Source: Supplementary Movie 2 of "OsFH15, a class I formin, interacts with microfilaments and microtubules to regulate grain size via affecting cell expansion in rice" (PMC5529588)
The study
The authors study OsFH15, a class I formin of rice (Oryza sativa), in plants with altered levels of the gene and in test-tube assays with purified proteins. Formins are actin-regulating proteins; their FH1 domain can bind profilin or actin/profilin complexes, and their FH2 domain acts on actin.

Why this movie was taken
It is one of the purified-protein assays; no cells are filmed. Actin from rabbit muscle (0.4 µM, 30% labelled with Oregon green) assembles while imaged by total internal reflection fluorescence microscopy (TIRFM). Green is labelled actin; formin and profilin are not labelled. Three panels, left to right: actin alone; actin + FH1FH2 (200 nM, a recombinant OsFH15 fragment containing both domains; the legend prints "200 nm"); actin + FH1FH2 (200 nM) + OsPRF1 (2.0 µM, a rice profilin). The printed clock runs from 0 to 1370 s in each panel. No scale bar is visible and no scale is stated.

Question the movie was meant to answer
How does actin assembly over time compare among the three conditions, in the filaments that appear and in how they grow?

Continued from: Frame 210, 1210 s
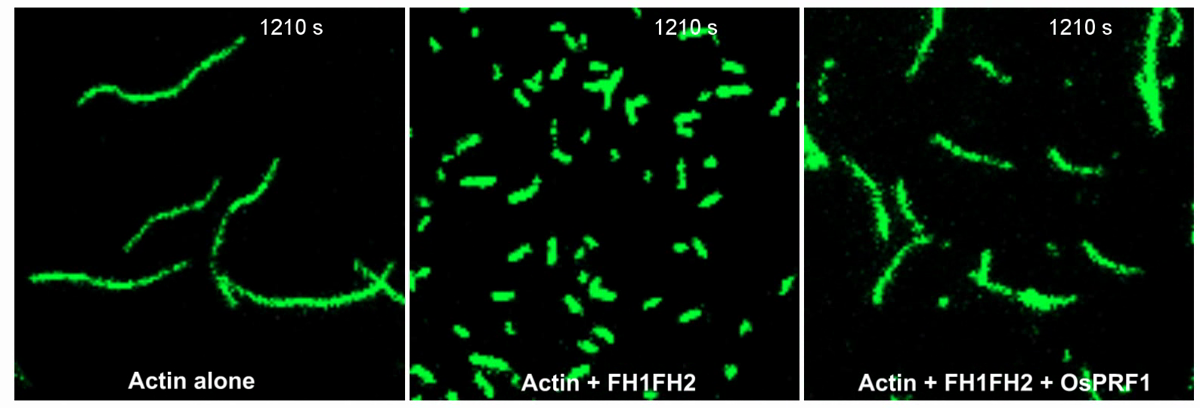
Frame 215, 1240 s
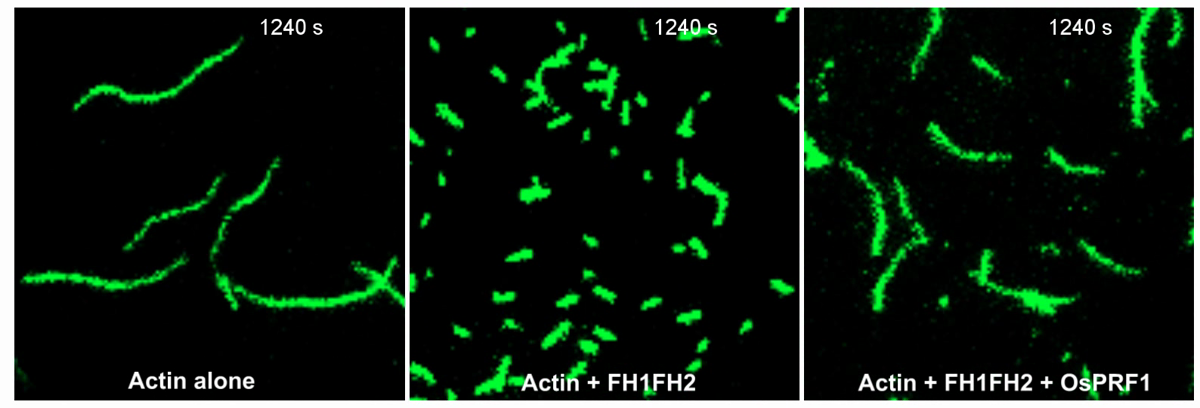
Actin alone still adds subunits slowly. The upper filament's left end and the captured filament's outer end each creep outward by a few percent, in the same direction from frame to frame, so usable monomer remains. The X at the long arm's tip persists as an overlap.

FH1FH2 keeps many short actin objects that regroup without clear elongation. Two overlapping rods near the centre stay at one site while switching between a compact cluster and an extended line, so their outline reports orientation rather than polymer gain. Near the top, short pieces join into a curved chain by 1230 s that persists at 1240 s; contact is likelier than growth at that speed, though annealing is possible. The horizontal rod that held its site is gone by 1220 s, so its attachment was only temporary.

With OsPRF1, the large filament shows a side projection near its lower part at 1240 s. It emerges where the older upper-right rod lay before the large filament landed, and points the same way, so it is most likely that rod being uncovered. The left-hand and lower-left rods both extend at their lower ends, the lower-left one at about the pace of actin alone; bending could explain part of the left-hand change.

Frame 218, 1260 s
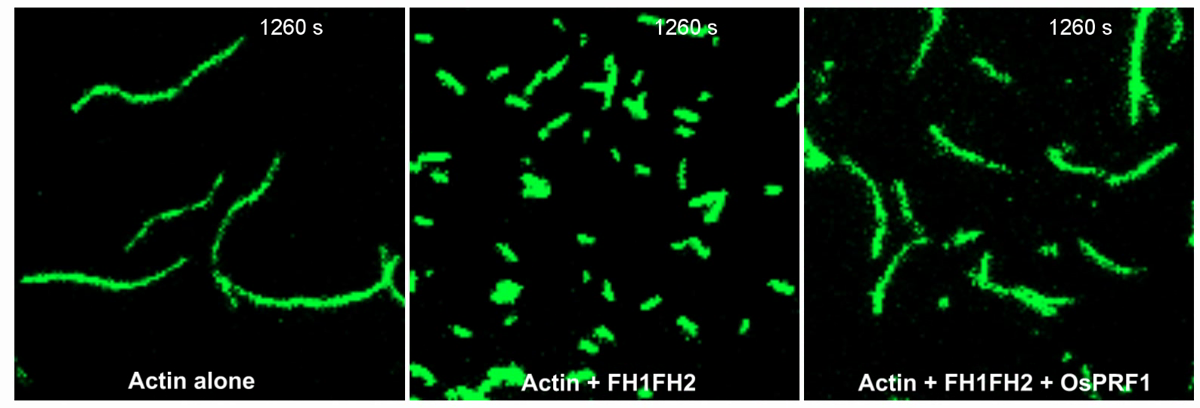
The profilin-containing mixture gains another sizeable filament by capture. With OsPRF1, it appears at 1250 s already as long as the longer rods, beside the short rod near the right, which was alone at 1240 s. Its outer end then stays put while its inner end swings down, so it is probably tethered near the outer end. By 1260 s it meets the rod at a shallow angle: end-to-end annealing is possible, but contact explains it equally well, and the sudden near-doubling in outline is not elongation. A shorter piece also arrives near the centre. Both probably assembled out of view, so the solution is still supplying filaments.

In FH1FH2 without profilin, the curved chain near the top separates by 1250 s, so it was probably contact rather than annealing. Short filaments gather into thicker clusters at the centre and below it, without clear lengthening.

Actin alone mainly flexes: the captured filament's tip bends up and recovers within 20 s, and the third filament swings from an X to a Y at the long arm's tip.

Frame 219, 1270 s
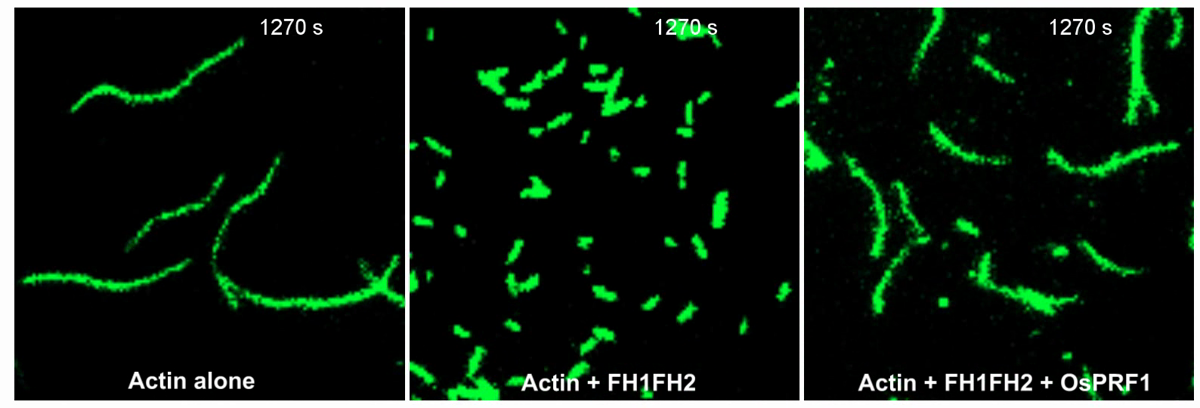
Filament mobility, not new polymer, accounts for nearly all of this 10 s interval. In FH1FH2 without OsPRF1, the compact cluster left of centre opens into two separate short rods. The rod above them turns through a large angle without clear lengthening, while a clump farther right gives way to one thick upright rod and other pieces gather near the top. The clusters are therefore at least partly reversible contacts among short filaments, not stable aggregates. Many short filaments still fit slow, FH2-held barbed ends or shared-out monomer.

With OsPRF1, the newly captured filament and the short rod near the right straighten into one smooth curve, their outer ends nearly fixed. Annealing has become more plausible, but overlap is not excluded. The large filament's lower end swings away from the older upper-right rod, so the pair now reads as two prongs: two filaments that cross, rather than one that splits.

In actin alone, the third filament swings from a Y back to an X at the long arm's tip; growth elsewhere barely exceeds flicker.

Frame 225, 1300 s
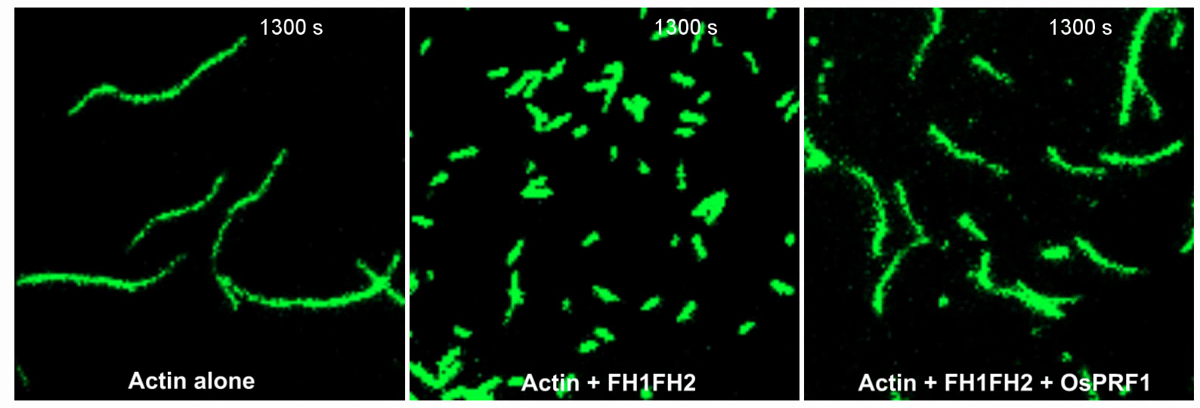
The OsPRF1 mixture now argues against annealing. The captured filament and the short rod near the right, which made one smooth curve at 1270 s, show a clear gap by 1290 s that persists at 1300 s, with each piece near its earlier length. They were probably touching end to end, although breakage of a weak join is not excluded. The large filament's two prongs change angle as it swings across the older upper-right rod. That rod's outer end lies slightly farther out than before the large filament landed, so it may still be adding subunits slowly.

FH1FH2 without OsPRF1 again makes longer outlines from short pieces. Left of centre, the two separated rods draw into a compact cluster, then line up with a third piece that was distinct at 1290 s and looks like their tail by 1300 s. The rod just above holds its site with no clear gain, still consistent with slow, FH2-held barbed ends or shared-out monomer.

In actin alone, the upper end of the fork creeps outward. The captured filament's outer end nearly reaches the field edge, but its inner end shifts the same way, so sliding may explain part of that.

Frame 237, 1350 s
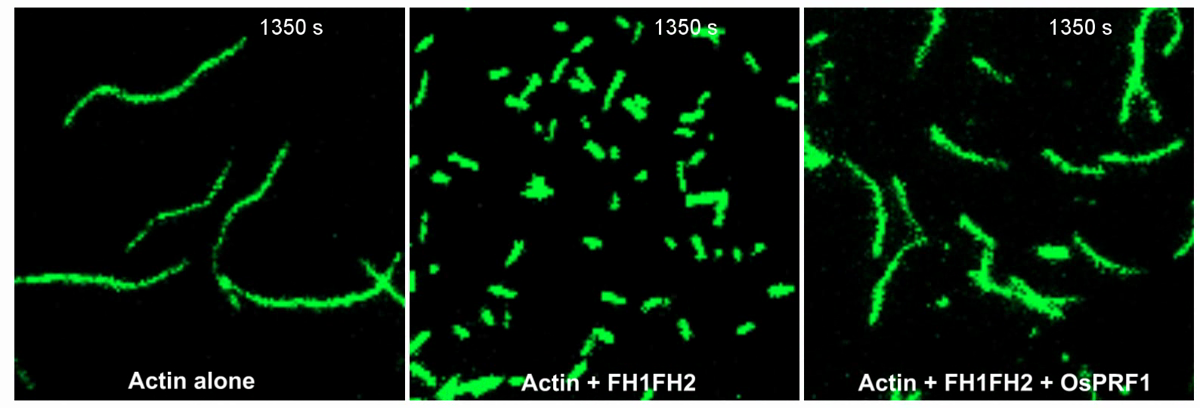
Actin alone is still elongating after more than 1,300 s. The late-nucleated filament gains about a tenth at its upper end while its lower end stays put, so monomer is not exhausted. The fork's upper end also creeps outward, while the captured filament mainly flexes.

With OsPRF1, the lower-left rod keeps extending at its lower end, at roughly the pace of actin alone. The captured filament and the short rod near the right line up again at 1330 s, then a slight break reappears, which favours repeated contact over annealing. A short central rod joins its lower neighbour into a kinked line by 1340 s; contact could account for much of this, although the rod itself may have lengthened slightly. The large filament nearly closes onto the older upper-right rod at 1330 s and reopens as a cross, as two separate filaments would.

FH1FH2 without OsPRF1 still shows many short filaments without clear elongation. The three-piece line left of centre breaks up by 1310 s, and the rod above it turns and returns at about its earlier length. One triangular clump persists, so not every cluster is transient.

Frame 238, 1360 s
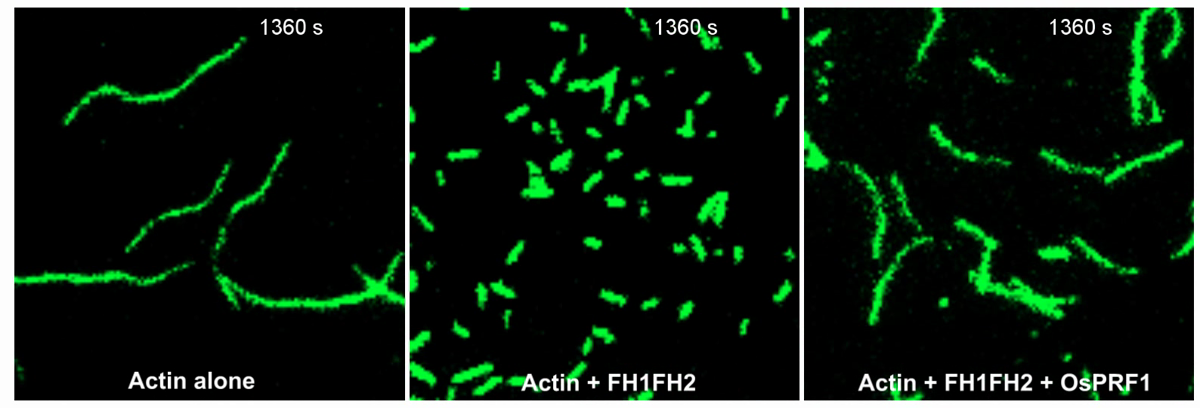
Filaments again rearrange faster than they could grow. In FH1FH2 without OsPRF1, short pieces near the top meet in a forked outline, and the angular outline at the right gives way to a compact wedge within 10 s. With no branching factor added, the fork is probably contact. The triangular clump holds its site and gains only a small piece at its top, while several rods lower down keep both place and length. Many persistent but short filaments still fit slow, FH2-held barbed ends, or monomer shared among too many starts.

With OsPRF1, the captured filament's inner end swings down to meet the short rod near the right at a sharp angle, while both outer ends stay put. Actin filaments are stiff over such distances, so this hinge favours two touching filaments over an annealed one. The large filament's prongs draw together again.

Actin alone mainly flexes; no end advances beyond flicker, though 10 s is too short to show a stall.

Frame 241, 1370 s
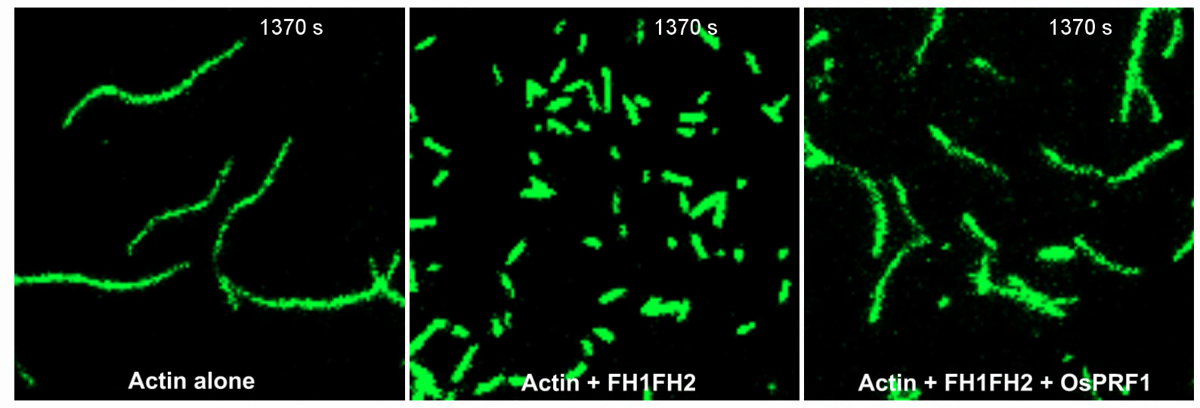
The filaments end the movie still swapping contacts, with no measurable growth in these 10 s. In FH1FH2 without OsPRF1, the forked outline near the top breaks into separate short pieces, the wedge at the right opens into a V, and the triangular clump sheds the piece it had just gained. One lower rod reverses its tilt at about the same site and length. A thick, longer object beside it appears too abruptly for elongation, so short filaments probably arrived or gathered there. With OsPRF1, the central rod parts from its lower neighbour, so their kinked line was probably contact; the large filament swings off the older rod beneath it again.

Over the whole run, actin alone makes few, long filaments. FH1FH2 makes many short ones whose held objects lengthen only about a tenth as fast, as expected if it promotes nucleation but slows barbed ends, though shared-out monomer could contribute. Adding OsPRF1 gives fewer, longer filaments, consistent with profilin limiting starts and FH1 feeding those ends. Held rods there average a little under half the actin-alone rate; a few match it, and one exceeded it at 540 to 650 s. Without a profilin-only mixture its separate effect cannot be isolated.

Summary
Actin assembly has two separable steps: rare nucleation, then subunit addition, mainly at barbed ends. The mixtures differ in both. Actin alone starts very few filaments. Two linear structures are faint by 80 s, and others nucleate late or settle from solution, including a long one at 910 s. The upper filament grows at one end at a nearly constant rate to the end, so monomer is not exhausted. With FH1FH2, about ten compact objects at 220 s become about thirty by 550 s and about sixty by the end. Those that hold their sites do lengthen, but only about a tenth as fast. In other formins, FH2 stabilises nuclei and slows barbed ends, which would explain this. With OsPRF1 added, puncta dominate until about 390 s; several then draw out into rods by 550 s, each mainly at one end. Growth is uneven, and filaments also arrive preformed (450, 580, 660, 1140 and 1250 s). Profilin probably limits starts while FH1 feeds profilin-actin to FH2-held ends. Late changes are mostly swinging, contact and separation.

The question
The movie largely answers it. Filaments are few and long in actin alone, many and short with FH1FH2, and intermediate in both number and length with OsPRF1 (860, 1140 and 1370 s). OsPRF1 restores elongation relative to FH1FH2 alone; the related rice formin OsFH3 also gives only small spots until profilin is added [PMC8706662]. Against actin alone, the acceleration is limited: growing held rods average a little under half its rate, some match it (1120–1240 s), and one exceeds it by about half for two minutes (540–650 s). Within this movie, short FH1FH2 filaments could reflect slowed barbed ends or monomer shared among many starts. The paper's companion dose series favours slowed ends: at 40 nM, filaments are no more numerous than in actin alone yet grow more slowly, and 100 nM gives half as many as 200 nM but no faster growth. Filaments out of view in solution remain a caveat, and its 200 nM panel is this same field, so it is not a repeat. Without a profilin-only mixture, OsPRF1's own effect cannot be separated from its cooperation with formin.

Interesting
First, rods with OsPRF1 elongate unevenly: the uppermost surges at 540–650 s, the rod near the right stays compact until about 800 s and then grows, and the lowest stalls after 860 s. Formin-held and free barbed ends may coexist, or tethering may block some ends. The variation is clear, its cause uncertain. Labelled formin with two-colour TIRFM would test this, as would unsaturated brightness, since with a yeast formin and the same dye profilin-fed filaments are dimmer than free ones [PMC11773026].

Second, the longest profilin-condition filaments arrive by capture (1140, 1250 s), so glass-bound rods may under-report growth in solution. Capture is fairly certain; faster solution growth is a guess, since these filaments could simply be older. Microfluidic growth from anchored seeds, or measuring lengths of phalloidin-stabilised samples from solution, would tell.

Third, FH1FH2 filaments cluster repeatedly, and one triangular clump persists. This could be weak side-binding: a companion movie at higher actin shows FH1FH2 filaments gathering into thick, bright arrays, which its authors call bundles. Here most contacts reverse within tens of seconds, and the pronged large filament with OsPRF1 is simply a newcomer lying across an older rod, so bundling in these fields stays a low-confidence reading. Low-speed sedimentation and adding FH1FH2 to preformed filaments, with crowding controls, would test it.

